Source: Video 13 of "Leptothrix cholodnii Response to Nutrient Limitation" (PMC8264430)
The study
The authors grow Leptothrix cholodnii, a bacterium that can form chains of cells wrapped in a self-secreted sheath, in media lacking chosen nutrients, and film what happens to growth, cell chains and sheath. Most of their films use very shallow microfluidic chambers.

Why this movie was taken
It compares two media in a deeper, unconfined volume of standing liquid. Strain SP-6 is filmed at the bottom surface of a polymer coverslip-bottom dish. Left: MSVP, the complete synthetic medium (control). Right: MSVP-C-Ca, the same medium without its carbon source (sodium pyruvate) and without added calcium. The images are greyscale; no fluorescent marker is mentioned. The methods give an LSM780 confocal microscope and one image every 15 min. The printed clock runs from 00:00 to 12:00, which with 49 frames fits hours:minutes (the text describes 24 h for SP-6 in the related figure, so the full experiment may have been longer). Each panel has a small black scale bar; its length is not stated.

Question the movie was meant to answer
How do cells at the bottom of the dish grow and arrange themselves over time in each of the two media?

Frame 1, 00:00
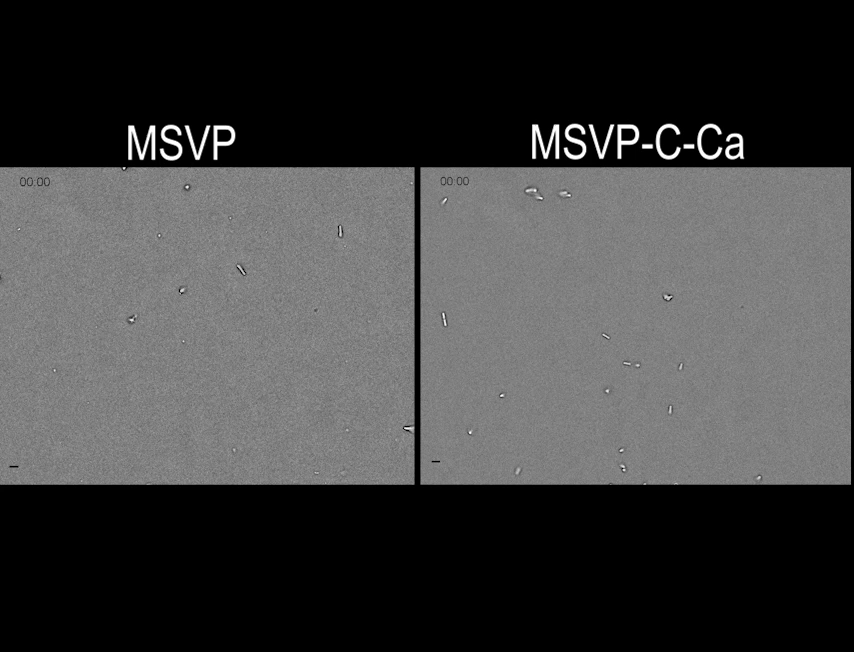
Leptothrix cholodnii SP-6 is a rod-shaped bacterium that normally grows as a filament: cells elongate, divide and stay end to end inside a sheath they secrete themselves. Other work shows that the sheath is woven from nanofibrils released at the cell surface, which also help cells stick to surfaces and to each other, and that calcium supports filament formation. Pyruvate supplies carbon and energy for both growth and sheath material. Omitting pyruvate and added calcium therefore tests whether starved cells can still multiply, stay linked and hold on to the dish floor, here in deep liquid where they are free to settle or leave.

At time zero both populations are sparse and no long chains have formed. The complete medium holds a few isolated short rods, while small round bodies nearby could be cells standing on end, cells out of focus or debris. The depleted medium starts with more cells, mostly single rods, with a few pairs or small clusters, so later growth should be judged against each panel's own start. Contrast here comes from unlabelled cell bodies, so a thin sheath could be present without being seen. One frame cannot show which cells are attached, swimming or dividing.

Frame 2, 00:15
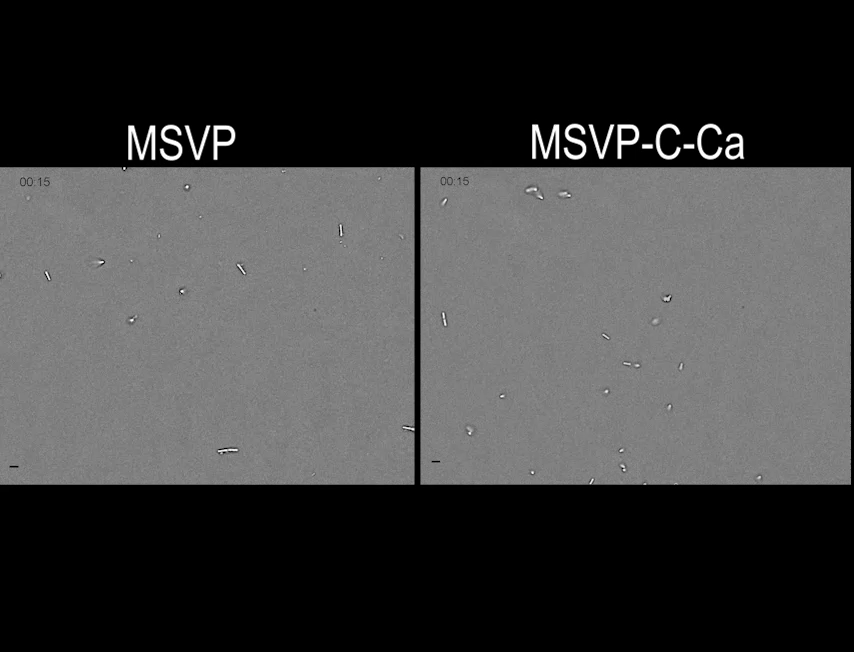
In these first 15 minutes, the dish floor gains cells by recruitment from the liquid above rather than by growth. In complete medium, a short chain about 1.6 times as long as a single rod, probably two or more linked cells, now lies where no such cell was visible, and two more rod-like cells have appeared elsewhere. Division could not build a chain on bare floor this fast, so these cells most likely sank or swam down already formed; in a closely related Leptothrix strain, short ensheathed chains as well as single cells are known to move (PMC5037351).

The rods present at the start keep their positions and angles, as most do in the depleted medium, which suggests early adhesion without pyruvate or added calcium, though cells may simply be resting on the floor. Attachment there is not uniform: one rod now looks like a compact spot at almost the same place, probably tipped up on one pole, which supports reading some round bodies as upright cells. A few others have arrived or left. Neither population shows clear elongation or division yet.

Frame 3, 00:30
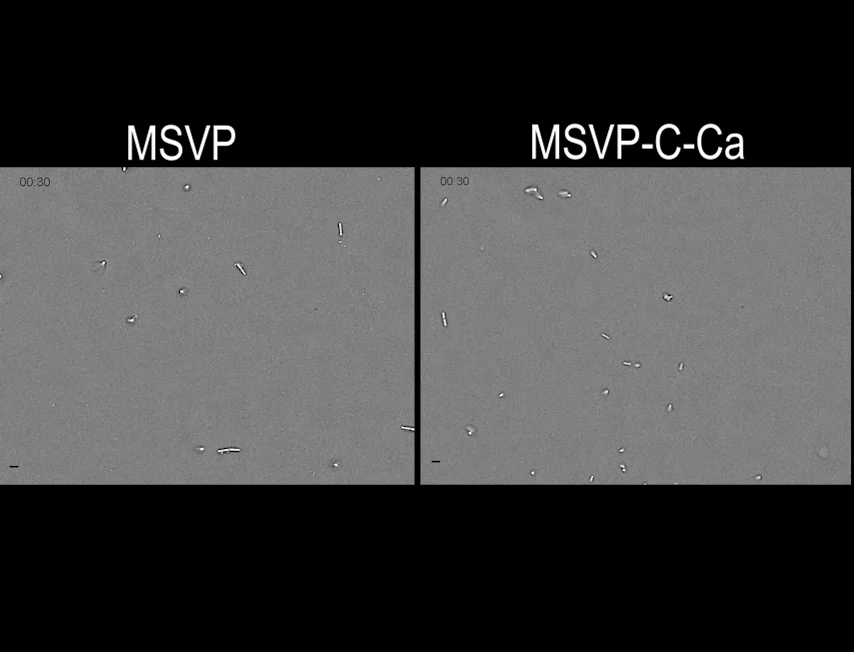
Exchange with the liquid above still dominates in both media, and lying flat does not yet mean firm attachment. In complete medium, a rod that had landed only in the previous interval has already gone, while two compact bodies have appeared, one beside the short chain. These are probably newly arrived cells touching down by one end. Another recent arrival has changed its angle almost on the spot, as a rod held at one pole would. The two rods present from the start stay where they were, so the newest arrivals hold less well than the early residents.

The chain stays linked and looks about a tenth longer, and the two resident rods look slightly longer too. That would fit cells elongating on pyruvate, but the differences are close to what can be resolved and need later frames.

In the depleted medium, one rod has landed on bare floor and a blurred body, probably a cell above the focal plane, has gone. Most other cells keep their places without clear lengthening, though 15 minutes is too short to call growth arrest.

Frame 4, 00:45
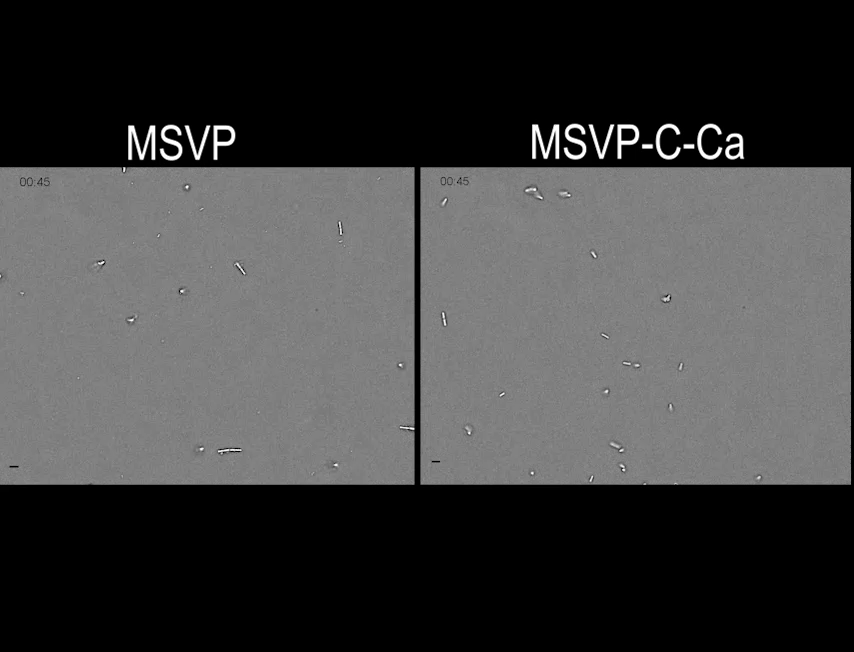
Cells are still reaching the floor in both media, while the complete medium gives a first, tentative hint of growth. There, a new compact body, probably a cell touching down end-on, has appeared on bare floor. The short chain stays linked and again looks marginally longer, and the two resident rods have lengthened by a similar few per cent. One of these rods now shows a faint break near its middle, as a dividing cell would if its daughters stayed end to end. Small gains repeated in all three fit pyruvate-fed elongation better than one reading did, but each step remains near the resolution limit.

In the depleted medium, a rod now lies against a compact body that was alone 15 minutes ago. A cell cannot grow that much so quickly, so either a second cell landed beside it or an upright cell or pair tipped flat. A small cluster has also changed outline without leaving, suggesting loosely held cells that pivot. The other rods keep their places and show no clear lengthening.

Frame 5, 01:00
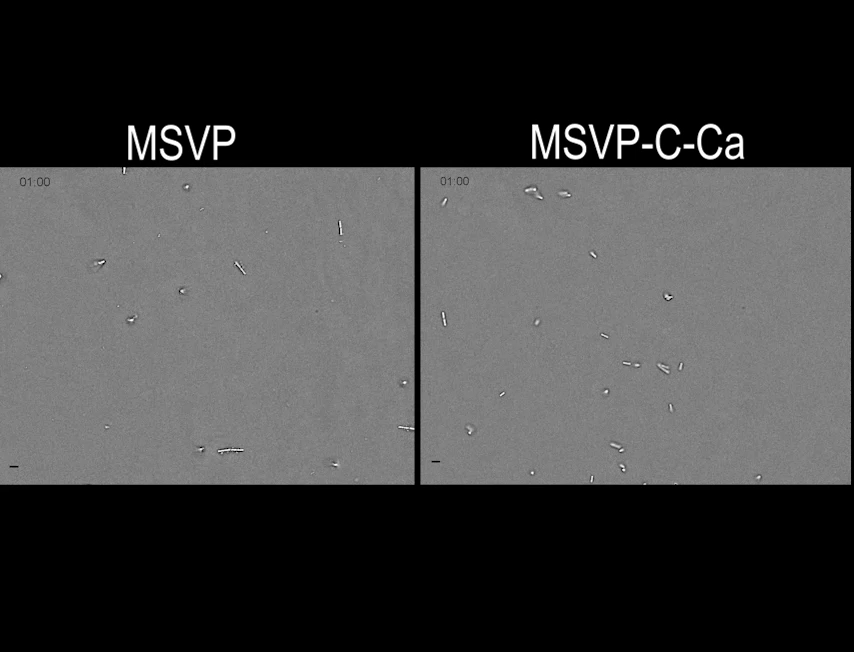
In complete medium, growth is now the better explanation for the repeated small gains: the chain has lengthened by roughly 9% in 15 minutes while staying linked, and by about 30% since it landed. One end holds its place and the other reaches farther out, as expected if cells elongate within a chain partly held to the floor. The two resident single rods have kept pace, each about a quarter longer than at 00:15. Pyruvate probably fuels this wall and cell-mass synthesis, though each step is still small and few divisions can be made out.

In the depleted medium, cells are still accumulating by arrival. Two rods now lie in a narrow V on previously bare floor, and a compact body, probably an upright cell, has appeared elsewhere. The V could be a loosely joined pair that landed together or two cells that met. A small cluster has again changed outline and shifted slightly, supporting loose attachment. A few settled rods may be a fraction longer, but the change is at the limit of what can be resolved and far below that in complete medium. Carbon limitation would explain the gap, though an hour remains short for proving arrest.

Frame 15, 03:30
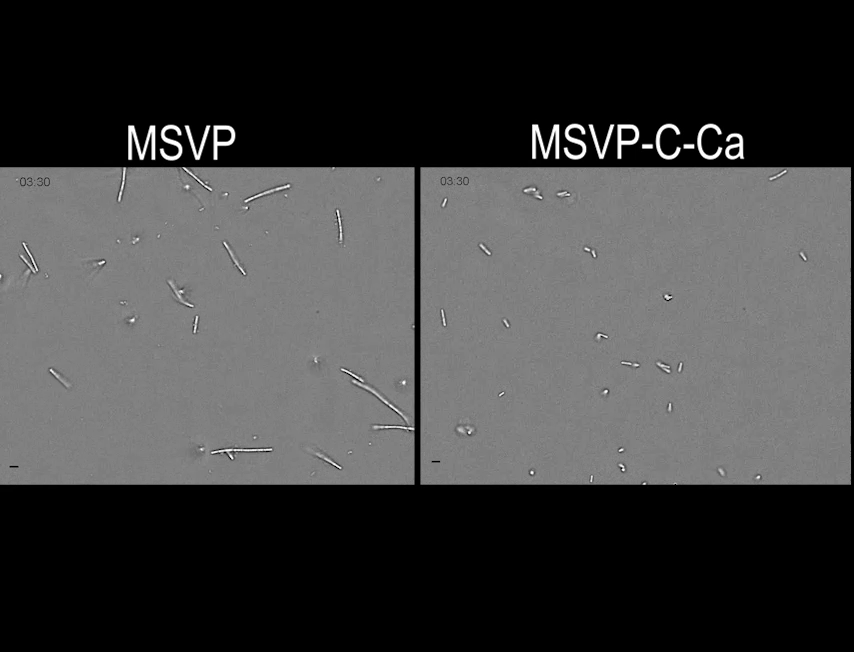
Pyruvate-fed cells are now clearly growing as linked chains. In complete medium, the tracked chain has become about 2.4 times longer in 2.5 hours, and two attached rods 2.1 to 2.5 times longer, a doubling of roughly two hours. This confirms the earlier tentative signs. Daughter cells probably stay joined end to end, although the sheath itself is not visible. Both ends of the tracked chain have moved, one much more than the other, so neither is rigidly anchored.

Settling also adds biomass: a chain too long to have grown here appeared already formed. One compact body became a tilted filament too quickly for growth, supporting the idea that some spots are upright cells or chains that lean over.

The depleted medium slows growth rather than stopping it at once. Several resident rods have lengthened by about 20 to 35% since 01:00, while at least one has stayed the same. The growing cells are probably spending internal carbon reserves or traces of pyruvate carried over, though neither is seen here. Cell numbers still shift through arrivals and losses: a cell group drifted in and left, a short chain landed, and a few neighbours joined.

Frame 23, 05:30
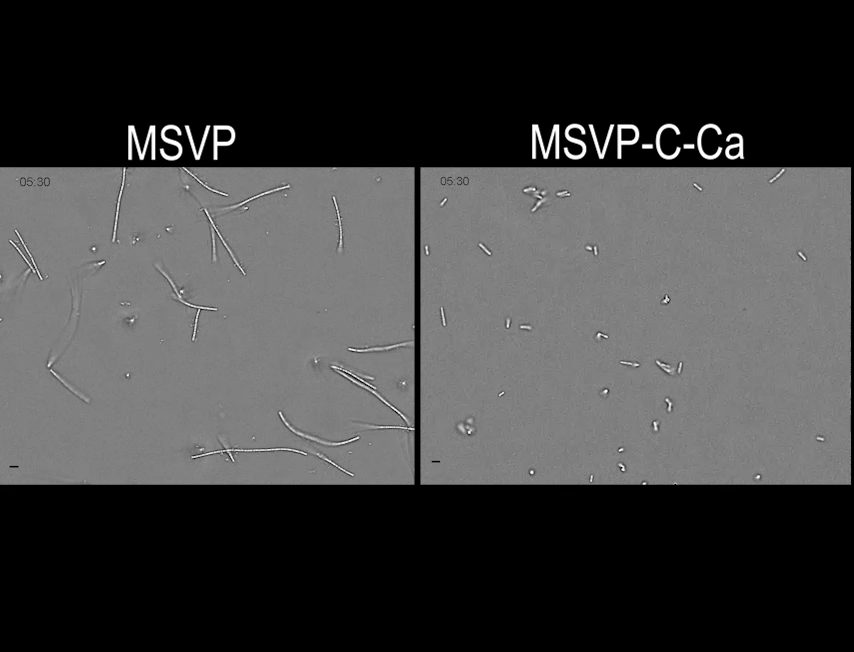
Growth on pyruvate continues with cells staying linked: chains in complete medium have become about 1.6 to 2 times longer in two hours, so there is no sign yet of nutrient or crowding limits. Several chains keep one end almost still while the other pushes outward, as expected if cells elongate along a chain held mainly at one end. The tracked chain extends at both ends, so its hold is probably elsewhere or looser. Neighbouring chains now meet and cross, beginning a loose mesh.

Settling adds to it. A long curved chain and a straight one landed already formed, and a faint chain now slopes up out of focus from beside an attached filament. Another chain lay on the floor for a single frame before leaving its place; the straight one could be the same chain resettled nearby. Either way, contact does not guarantee adhesion.

In the depleted medium, resident rods still lengthen slowly, by roughly 5 to 20% in these two hours. Small clusters gain cells, most likely by capture from the liquid, although division in one newly bent pair cannot be excluded. One rod repeatedly swivels on the spot, suggesting a pole tether; other visitors leave.

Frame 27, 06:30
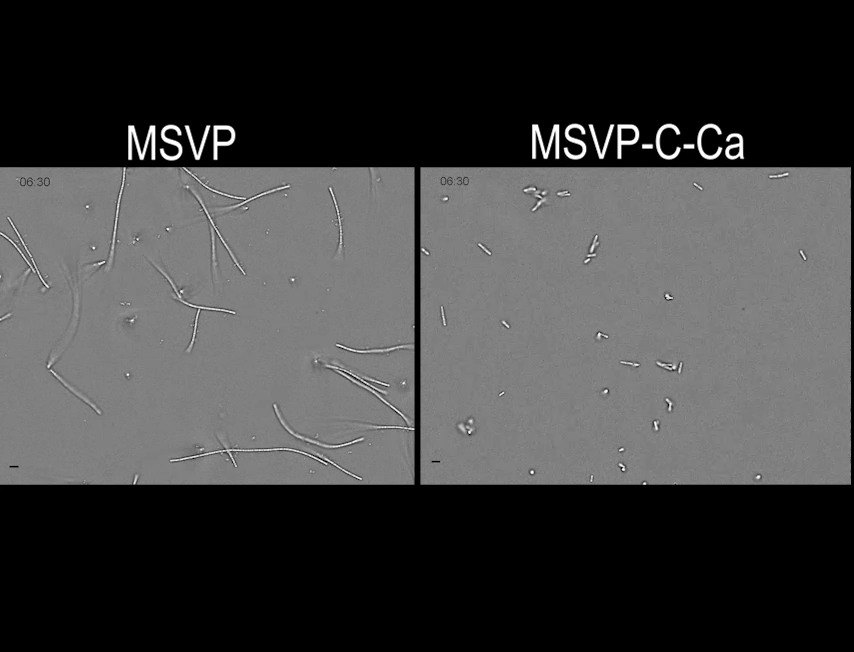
In complete medium, pyruvate-fed chains keep lengthening without slowing. Several have become about 1.3 times longer in this hour, matching the previous two hours, so carbon supply and crowding still do not appear limiting. One chain remains fixed where its end meets the floor while its free end advances; others extend both ways. A chain growing in from outside the field has reached a neighbour's tip, so elongation itself is building the mesh. Some growing ends blur, probably because they lift into the liquid.

In the depleted medium, a small cell group abruptly gained cells within 15 minutes, too fast for growth, so it captured arrivals. The enlarged group then swung through a wide angle without breaking up: its cells hold each other more firmly than they hold the floor, perhaps through secreted fibrils. Single rods are less secure. One turned on the spot, then shifted, blurred and vanished, and another left a neighbour's side. Rods that stay still lengthen by only about 3 to 5% in this hour, so their slow growth continues but is fading.

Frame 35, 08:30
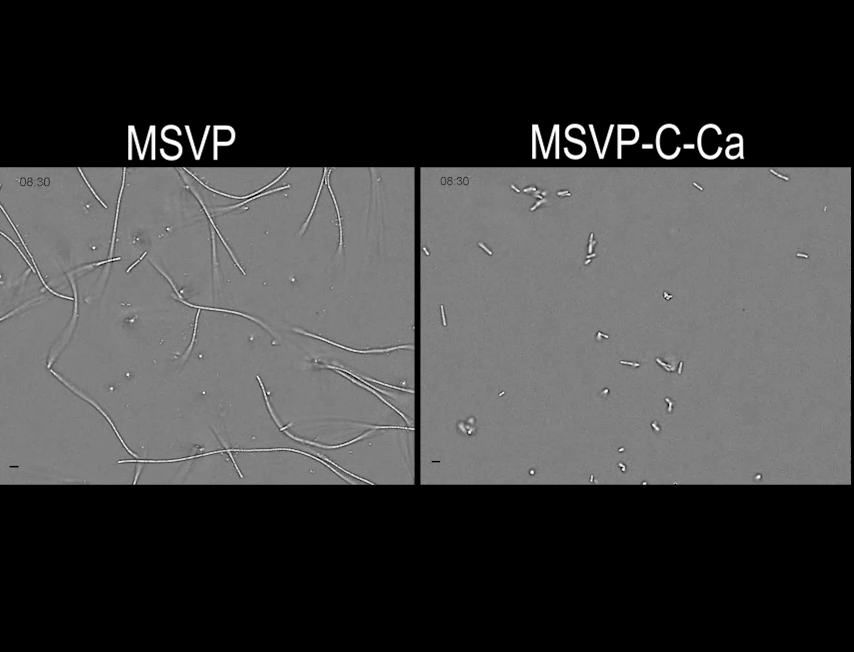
Chains on pyruvate are still growing at close to full pace and are now closing the gaps between them. Several have lengthened about 1.7 to 1.9 times in two hours, so no carbon or crowding limit is apparent. One chain keeps its hold at one end while its free tip advances farther in the second hour than in the first, as expected if cells all along the chain elongate and divide. That tip has reached the long tracked chain, and two other tips are converging across open floor. A short, newly settled chain has also lengthened and parted near its middle, and both halves keep growing, so recruits join the growth; contact alone need not mean bonding.

In the depleted medium, elongation has almost stopped: resident rods gain about 5% or less in two hours. The rod near the edge of the field, at more than one and a half times its starting length, now shows extra cross-breaks, so slow growth probably included divisions. One edge cluster has gained a rod, probably by capture, while a single rod and a compact body have left. Another rod swings back and forth, its midpoint barely moving, so its tether may lie along the body rather than at a pole. Starved cells thus exchange and regroup with very little further growth.

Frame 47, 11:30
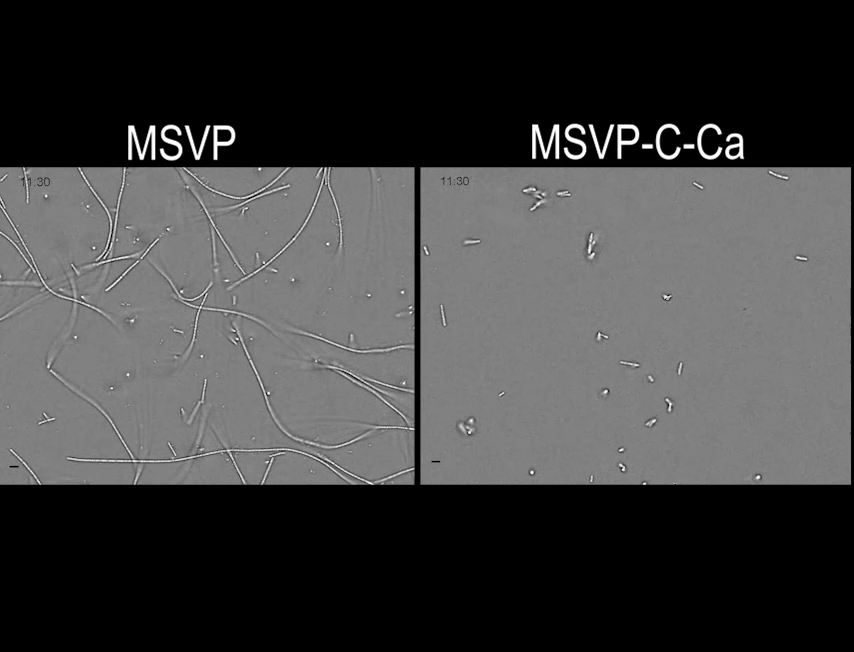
Elongation in complete medium is now knitting the chains into an open, overlapping mesh, while chain tips begin to break off. The short settled pair of chains is about 2.7 times longer after three hours, with growth easing only slightly, from about 1.45 to 1.35 times per hour. Neighbouring tips have pushed across formerly bare floor, and one curls away where it meets a crossing chain, probably because contact deflects it.

Two long chains alternately advance and draw back. In one, a gap separates the end cells at 10:15 and 10:30, and at 11:15 a curved fragment several cells long lies loose beside the shortened tip; by 11:30 it has gone. Filaments of a strain closely related to SP-6 shed short multicell fragments from their tips in the same way (PMC5037351). Short rods and short chains have also appeared between the filaments; some are probably such fragments, others arrivals from elsewhere.

In the depleted medium, a small group has left its place, while the rod beside it stayed, and an edge cluster lost a rod it had gained. One pair-like body has turned and broadened, perhaps by capturing a cell. Persistent rods lengthen by only about 4 to 8% in three hours, so growth is close to arrest. Because carbon and calcium are both missing, their separate effects remain unresolved.

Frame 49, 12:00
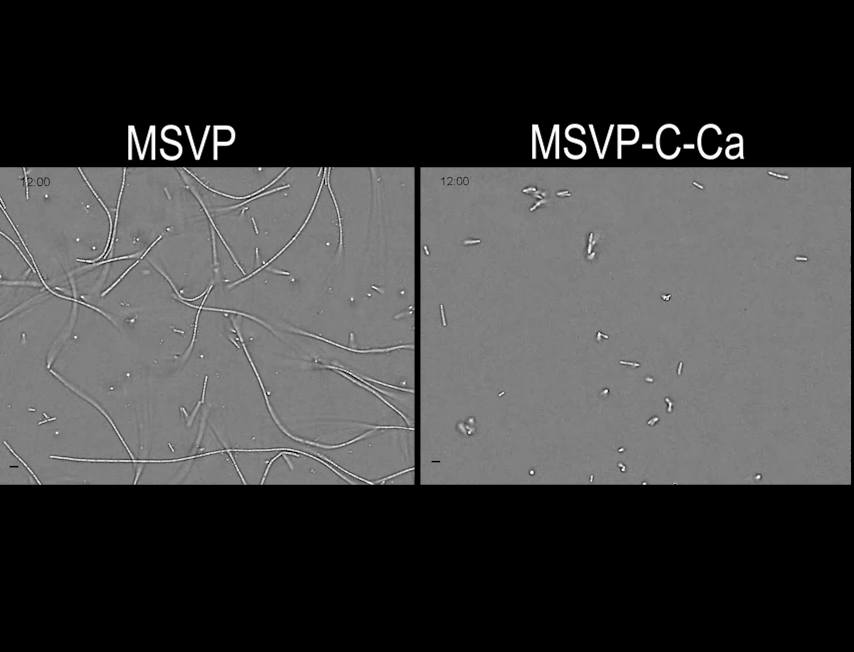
Growth in complete medium continues to the end of the film, and the chains now steer one another. A long chain near the floor pushes its free tip across open ground again, after drawing back, and the short settled chains lengthen by about 14% in this half hour, only a little below their earlier pace. Two tips that have met crossing chains bend and run alongside them. Growth behind each tip probably pushes it against its neighbour and bends it, so crowding redirects the chains into the mesh.

Short rods turn over fast between the chains, several lasting only one frame. Such cells are probably motile or loosely settled. The tip fragments that broke loose before 11:30 make the chains themselves one likely source, although no new break is clear in this half hour.

In the depleted medium, the same cells and clusters remain, without measurable lengthening. One rod swings and returns, another short body turns almost in place, and a small cluster changes outline, consistent with loose tethering. After 12 hours, starved cells persist as single rods, small groups or chains of a few cells, without building long filaments; whether they are still viable is not shown.

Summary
Leptothrix cholodnii turns pyruvate into chains: cells elongate and divide while their daughters stay linked, so growth spreads outward from wherever a chain is held. In complete medium, arrivals were the most visible change in the first 45 minutes, but resident rods and a landed chain were already lengthening. By 03:30 the tracked chain was about 2.4 times longer than at 01:00. Length kept doubling roughly every 2 hours, easing to about 2.5 hours by the end. By 05:30 chains crossed, and by 11:30 elongation, settling and contact bending had built an open, overlapping mesh, partly rising out of focus. From about 10:00, some tips also broke off as short fragments.

Without pyruvate and added calcium, growth was slow and faded out. Several rods present at the start reached about 1.6 to 1.9 times their first length, mostly within six hours, gained only a few per cent afterwards and stopped measurably by 12:00; others hardly grew. Cells also arrived, pivoted, left or joined small groups. One rod that landed at 00:30 gained a neighbour by 03:00, became a larger group abruptly at 05:45, swung round by 06:30 and changed outline at 10:15, which fits capture and rearrangement better than growth.

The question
In complete medium, cells at the dish floor grow into long linked chains that overlap as a loose mesh. In the depleted medium, they at most double and remain short rods, chains of a few cells and small clusters that shift and exchange with the liquid. The movie answers this clearly for growth and arrangement: 00:00 and 00:45 show similar sparse cells, 03:30 shows divergence, and 08:30 and 12:00 show mesh against scattered rods. The control even started with fewer cells.

The answer is partial for mechanism. Carbon and calcium were removed together, the unlabelled sheath is not seen, viability is untested, and only one field per medium is shown.

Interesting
1. Starved cells gather by capture. The group enlarged at 05:45 swung as a unit, so cells may bind each other better than the floor, perhaps through nanofibrils. Capture is fairly certain; the adhesive is a guess. Fibril labelling, a sheathless mutant and calcium add-back would test it.

2. Starved rods complete roughly one doubling or less, then stop. One edge rod grew to about 1.6 times its length and gained cross-breaks; two others reached 1.8 to 1.9 times. Confidence in the lengthening is high, because they stayed flat and in place while other rods nearby kept their length. Cells in the study's shallow-chamber film of the same depleted medium also elongate slowly. The carbon source is a guess: internal reserves or carried-over pyruvate. Extra washing, storage-granule staining and pyruvate add-back would separate these.

3. Growing chains shed their tips. Gaps opened near one tip at 10:15 and 10:30, and a fragment several cells long lay loose beside it at 11:15, while short rods became common between chains. A strain closely related to SP-6 releases multicell fragments from filament tips, and these can move, gather and elongate again (PMC5037351). Confidence is moderate, since one image every 15 minutes misses each break, and some rods may come from elsewhere. Second-scale imaging, flagellar labelling and mixed fluorescent strains could trace their origin.

